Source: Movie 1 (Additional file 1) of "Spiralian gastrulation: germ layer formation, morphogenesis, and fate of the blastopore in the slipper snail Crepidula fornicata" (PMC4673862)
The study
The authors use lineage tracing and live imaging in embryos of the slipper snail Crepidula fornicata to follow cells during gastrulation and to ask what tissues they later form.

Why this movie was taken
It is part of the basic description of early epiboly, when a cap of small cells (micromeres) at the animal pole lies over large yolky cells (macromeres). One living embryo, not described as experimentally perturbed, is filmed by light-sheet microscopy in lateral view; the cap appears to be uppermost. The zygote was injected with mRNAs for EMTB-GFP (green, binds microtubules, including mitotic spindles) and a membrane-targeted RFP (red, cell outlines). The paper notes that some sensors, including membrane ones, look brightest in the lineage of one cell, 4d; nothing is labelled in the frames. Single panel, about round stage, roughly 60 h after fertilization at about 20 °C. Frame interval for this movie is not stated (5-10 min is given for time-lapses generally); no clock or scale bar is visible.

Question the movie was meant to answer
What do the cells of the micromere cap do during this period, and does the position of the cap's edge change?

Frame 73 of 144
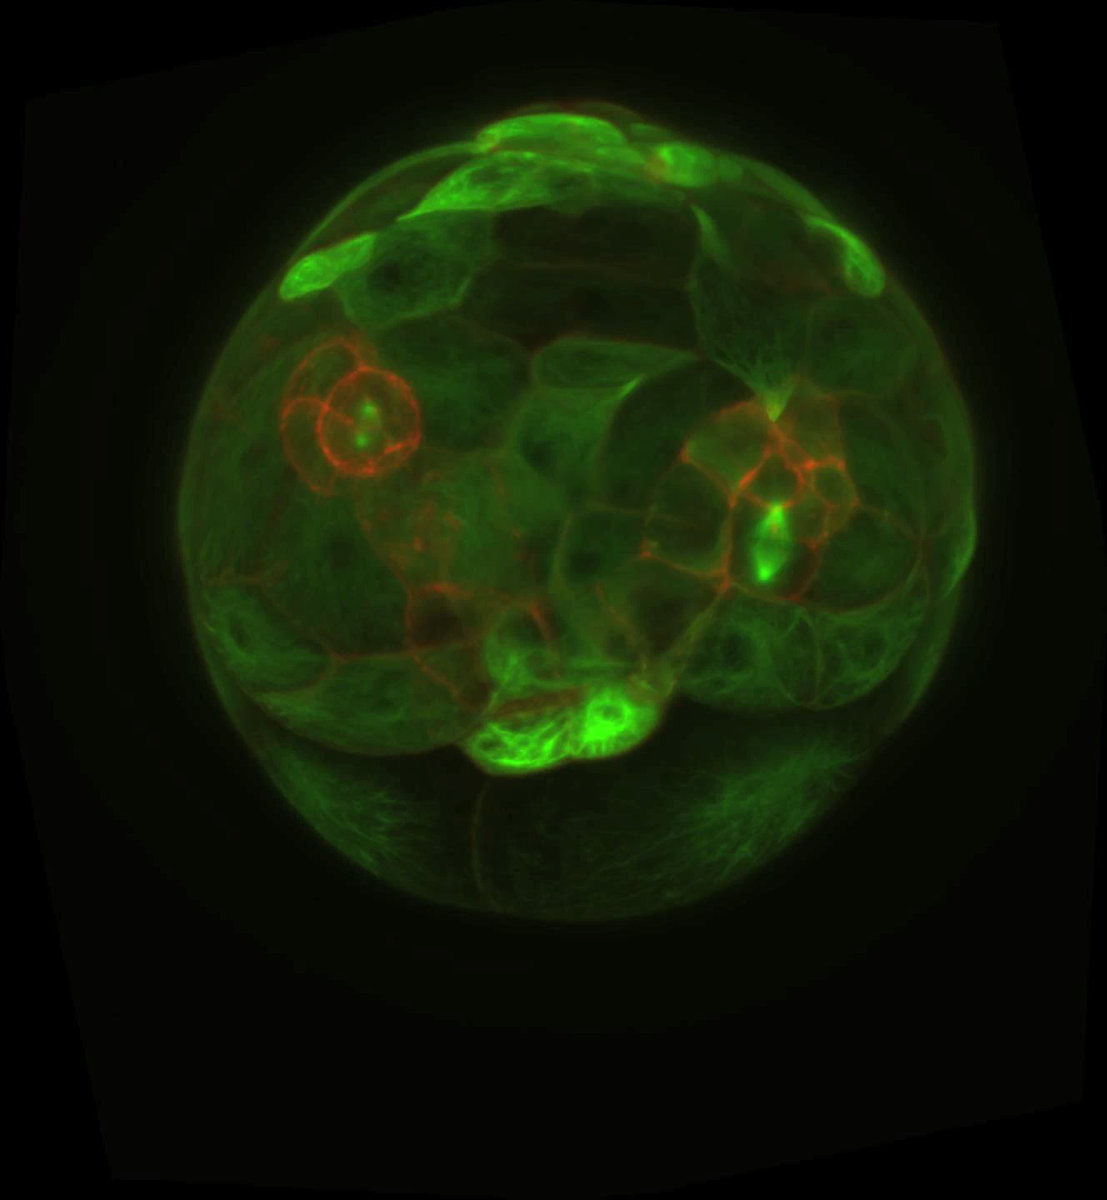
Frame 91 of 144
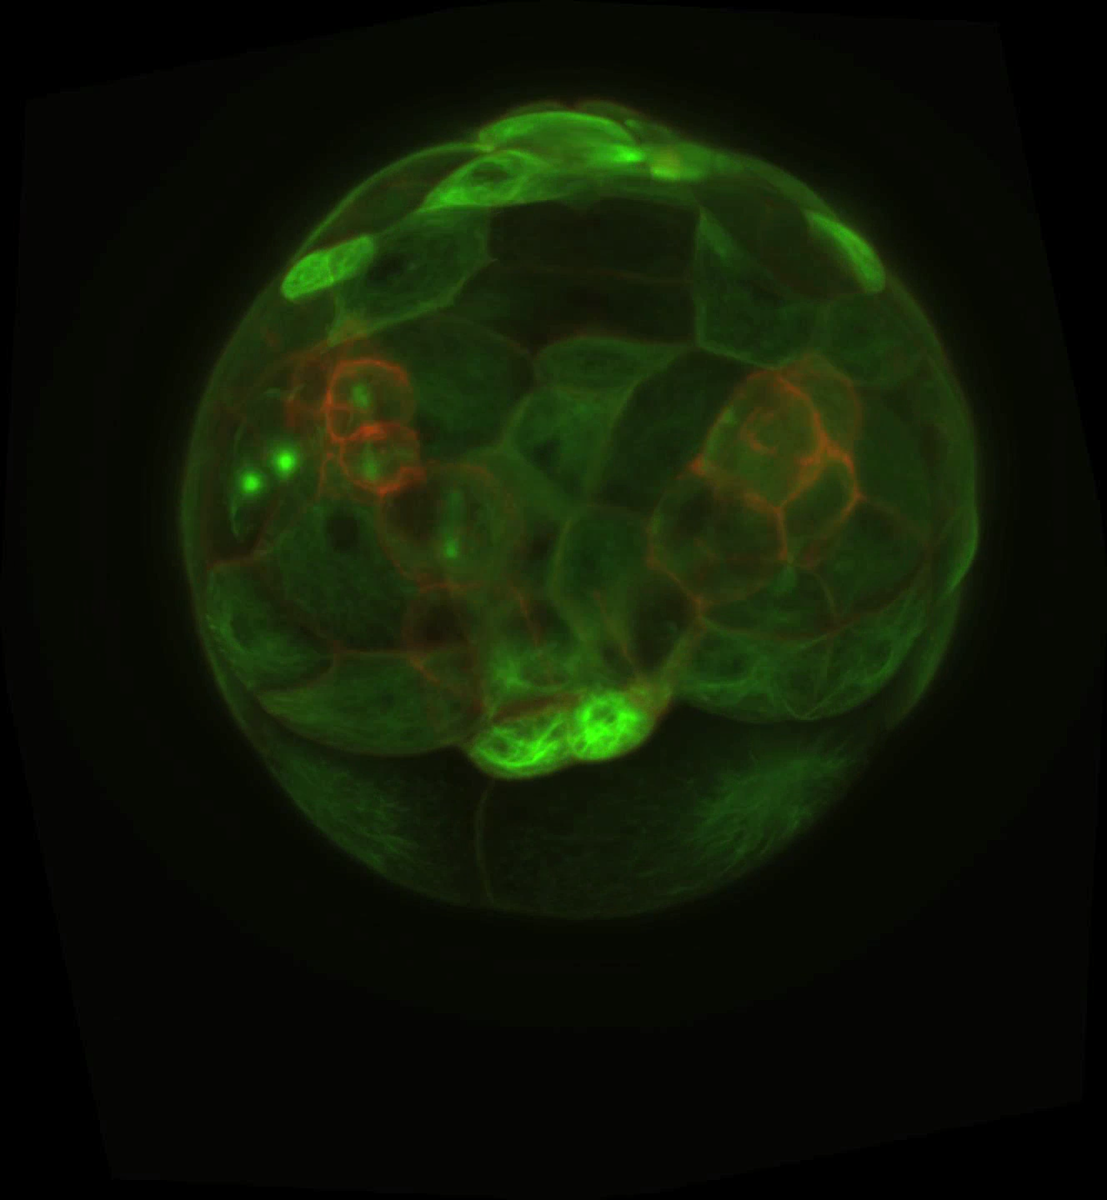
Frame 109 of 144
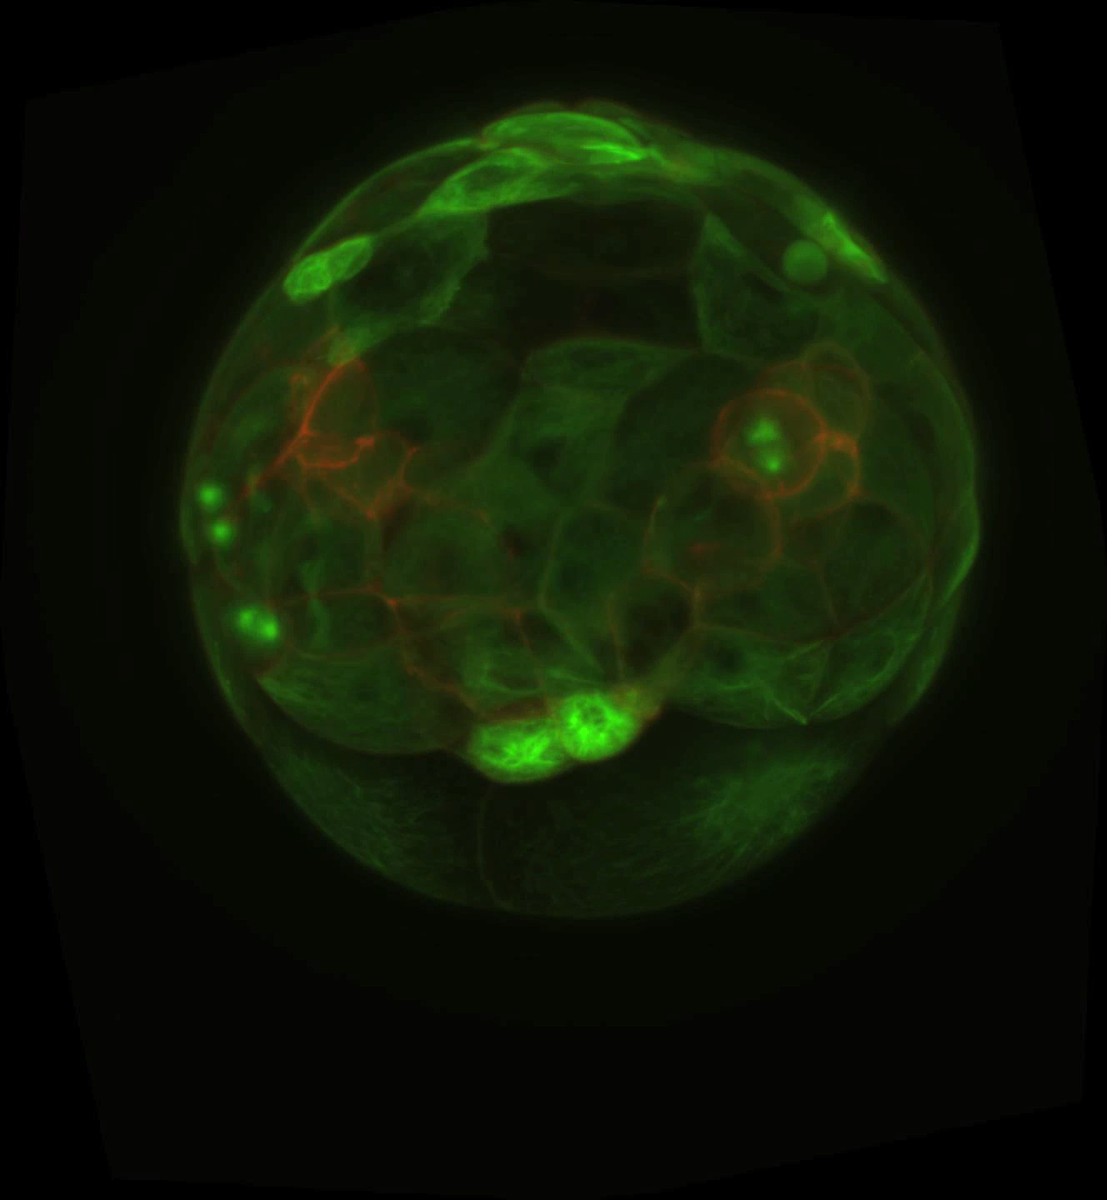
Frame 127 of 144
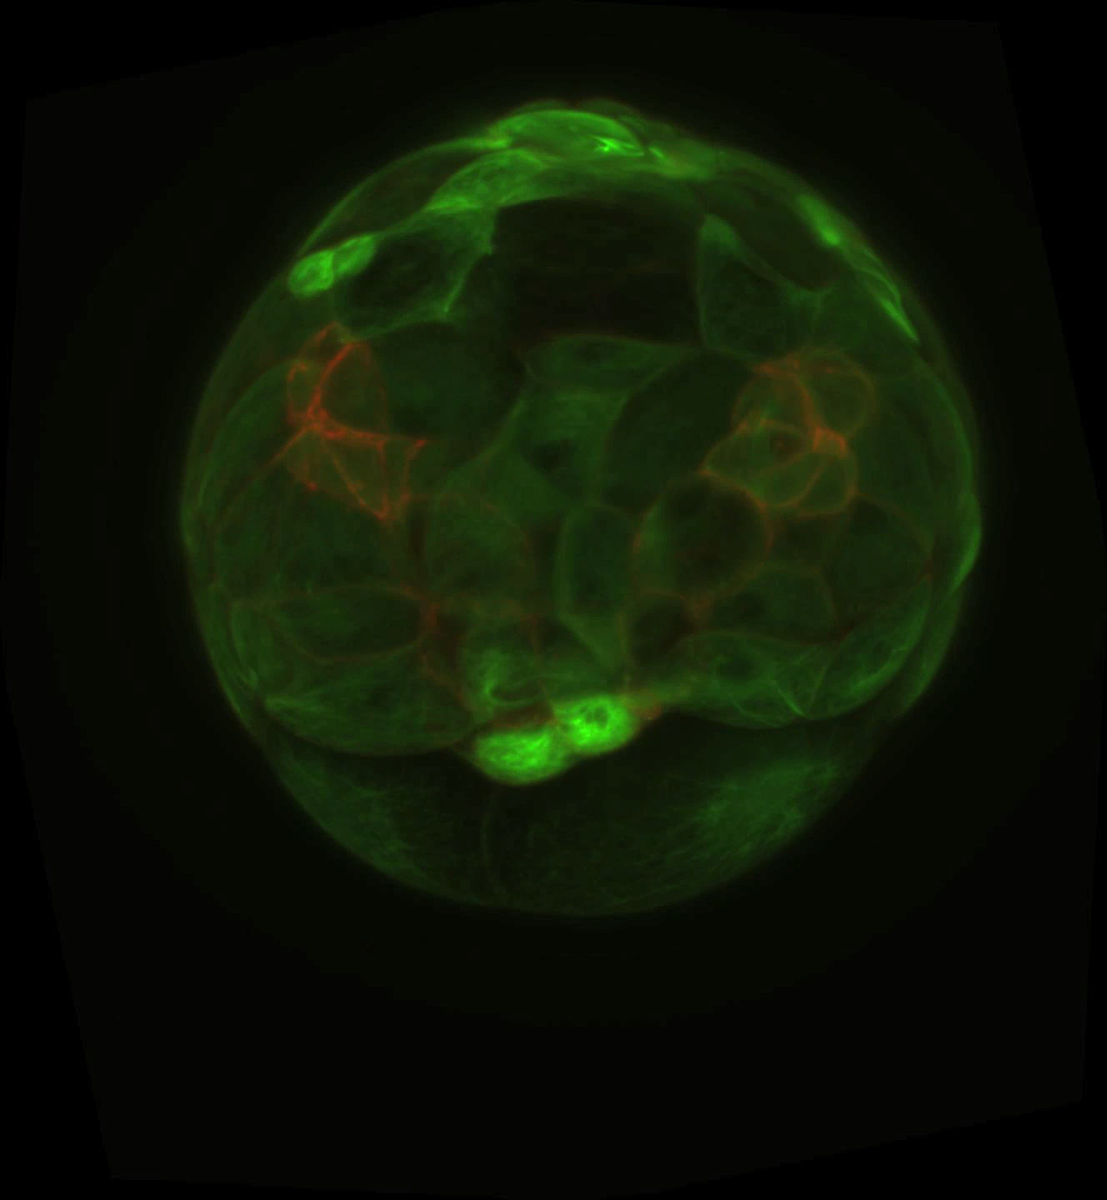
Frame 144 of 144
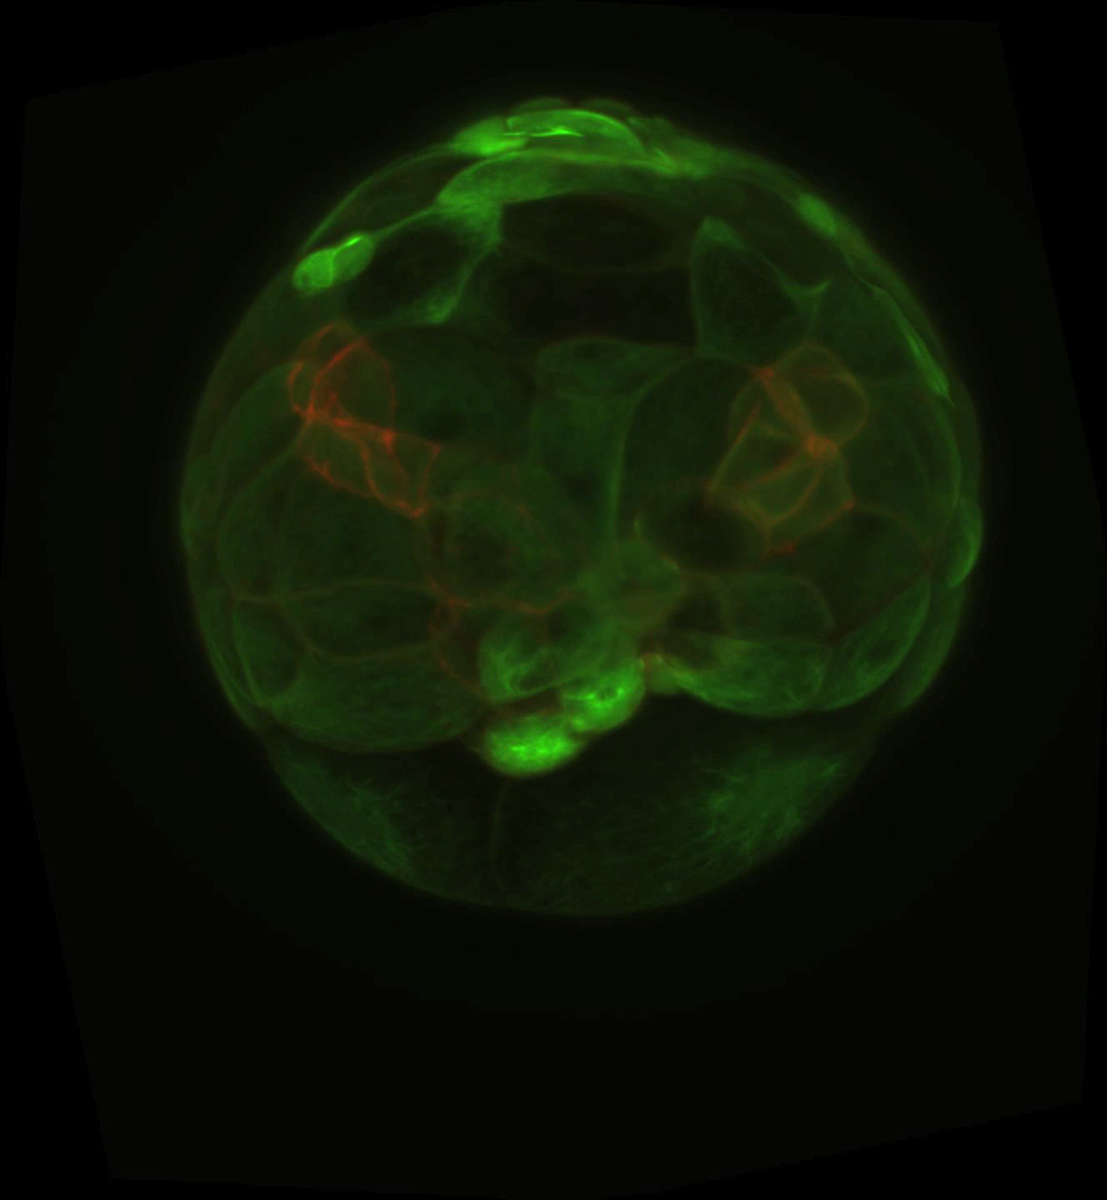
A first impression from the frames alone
A fast midline contraction draws a neighbour into a straight strand and notches the rim. Seen: a tall midline cell with a clear dark nucleus becomes a compact, diffuse EMTB patch between about frames 135 and 139. Its animal neighbour then forms a thin, straight, bright line aimed at the patch, the adjacent round dark cell loses its clear outline, and the nearby rim rises. No asters are visible. Inference: straight, converging contacts suggest tension, so apical constriction or the first step of internalisation is plausible. Early mitosis remains open because the movie ends soon afterwards.

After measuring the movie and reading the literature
Midline cell abruptly shortens at snail embryo's rim
In one filmed slipper-snail embryo, one tall midline cell beside the edge of the spreading cell cap appears to become a shorter, rounder patch within about 40 minutes while the edge next to it rises; the cause, and even whether it is the same cell throughout, could not be tested because the film is a projection and ends soon after.

This rests on 1 event in 1 embryo, and the tests that would explain it (sections, actin or myosin, a nuclear marker, lineage label, later frames) cannot be run. What is confirmed is a local shape change, not its cause.

Just above the bright compact cells on the posterior rim, a tall tapering cell keeps its form until about frame 135. Local image change then peaks at 0.126, about 2.5 times the earlier maximum, while yolk, cap top and right flank stay within 0.2 px. One frame is about 10 min, so the main step lasts roughly 40 min. The tapered foot is no longer traceable from 137; outline height falls from 173 to about 80 px, width grows, and area drops by roughly a third. The rim junction rises 46 px between 135 and 144. The animal neighbour's border narrows from 29 to 15 px.

Several results go against a simple contraction. The rim began to rise by about 130, before the cell collapsed. Summed green fell by 25-35%. The 'strand' is an old border that was nearly as narrow at frame 100. The tall cell has two faint dark areas rather than one clear nucleus. Two faint spots flank the patch at 141, scoring 0.25 and 0.29; a deep dividing cell scores 0.49-0.70, but only 0.30 at its earliest measured frame, so early or deep mitosis remains open.

The most likely reading, at under even odds, is that a midline cell shortens as its foot leaves the rim, whether by its own pull or by squeezing. That the patch is the same cell is inferred, because a crescent cell overlaps it. The lineage is unknown: it resembles a 2d cell in a cartoon, but the paper's 4d label points to this region. Sliding of cells, apical constriction and light damage are less likely but not excluded.

The source paper prints the end state in Fig. 1w and Fig. S1w without comment. It describes exclusion of 2d cells from the posterior lip by zippering at 94-97 hpf, about 10 h later than this event. None of 4 other movies shows the same event; 2 show looser posterior gathering, and all view the wrong side. Searches of open papers found no closer match.

Verdict: a genuine local change in one embryo, probably an instance of known posterior-lip rearrangement, with mechanism untested and modest interest.

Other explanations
(a) Mitotic rounding, about 25%. For: rounding, dark areas gone at 136, paired spots at 141 (0.25 and 0.29), faint seam and dark area at 143-144. Against: the spots are weak (a deep dividing cell used as control reaches 0.49-0.70 in frames 86-96, and 0.30 at frame 84 early on), no spindle lies between them (centre 0.07-0.14), the right one follows a bright streak seen at 138, and in one clear mitosis (frames 13-25) asters were bright while the dark nucleus remained. An early or deep spindle stays possible, because the control's own early value (0.30) equals the patch's maximum.
(b) One cell or layer sliding over another, about 15%. For: overlapping crescent cell, crossing borders at 138. Against: rim and a neighbour's border also move.
(c) Apical constriction with internalisation, about 10%. For: smaller outline, higher mean green, straight border. Against: lower summed green; patch still visible at 144; apical surface unresolved.
(d) Damage or death after 24 h of light, about 5%. For: lost internal detail, lobe at 143-144; a ball near a bright cap cell fades by 115, cause unknown. Against: outline persists, no fragments.
(e) Whole-image drift, splice or focus jump: excluded.

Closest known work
Nearest opened paper: PMC4673862 (the source). Same: posterior-midline cells leave the lip and lateral cells move together. Differs: later (94-97 hpf against roughly 82-84 hpf here, if the film starts near 60 hpf), lineage-labelled, many cells. Left as new: only the abrupt shape change of 1 unidentified cell in 1 embryo, about 10 h earlier.
PMC3724503 (opened, passages only): Crepidula 4d lineage; 1mL/R and 3mL/R lie centrally toward the posterior/vegetal pole; bears on identity, and the passages returned do not describe this event.
Search abstracts only, not opened: PMC10171865 (apical constriction in mouse ingression); PMC7645651 (leading-edge intercalation in insect epiboly); PMC5764573 (4d lineage in Platynereis).

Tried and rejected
Whole-frame artefacts: rejected. Strand as a new structure: rejected. Image-correlation shift inside the event box: not used, content changes. Column-threshold rim height: failed in several columns (-1 or 799), replaced by the red junction spot. Dark-area tracking after 136: caught by the box edge, so nuclear return at 143-144 is only an impression. Spot test with a deep-cell control: weak paired spots, does not exclude early mitosis. One out-of-memory run redone.

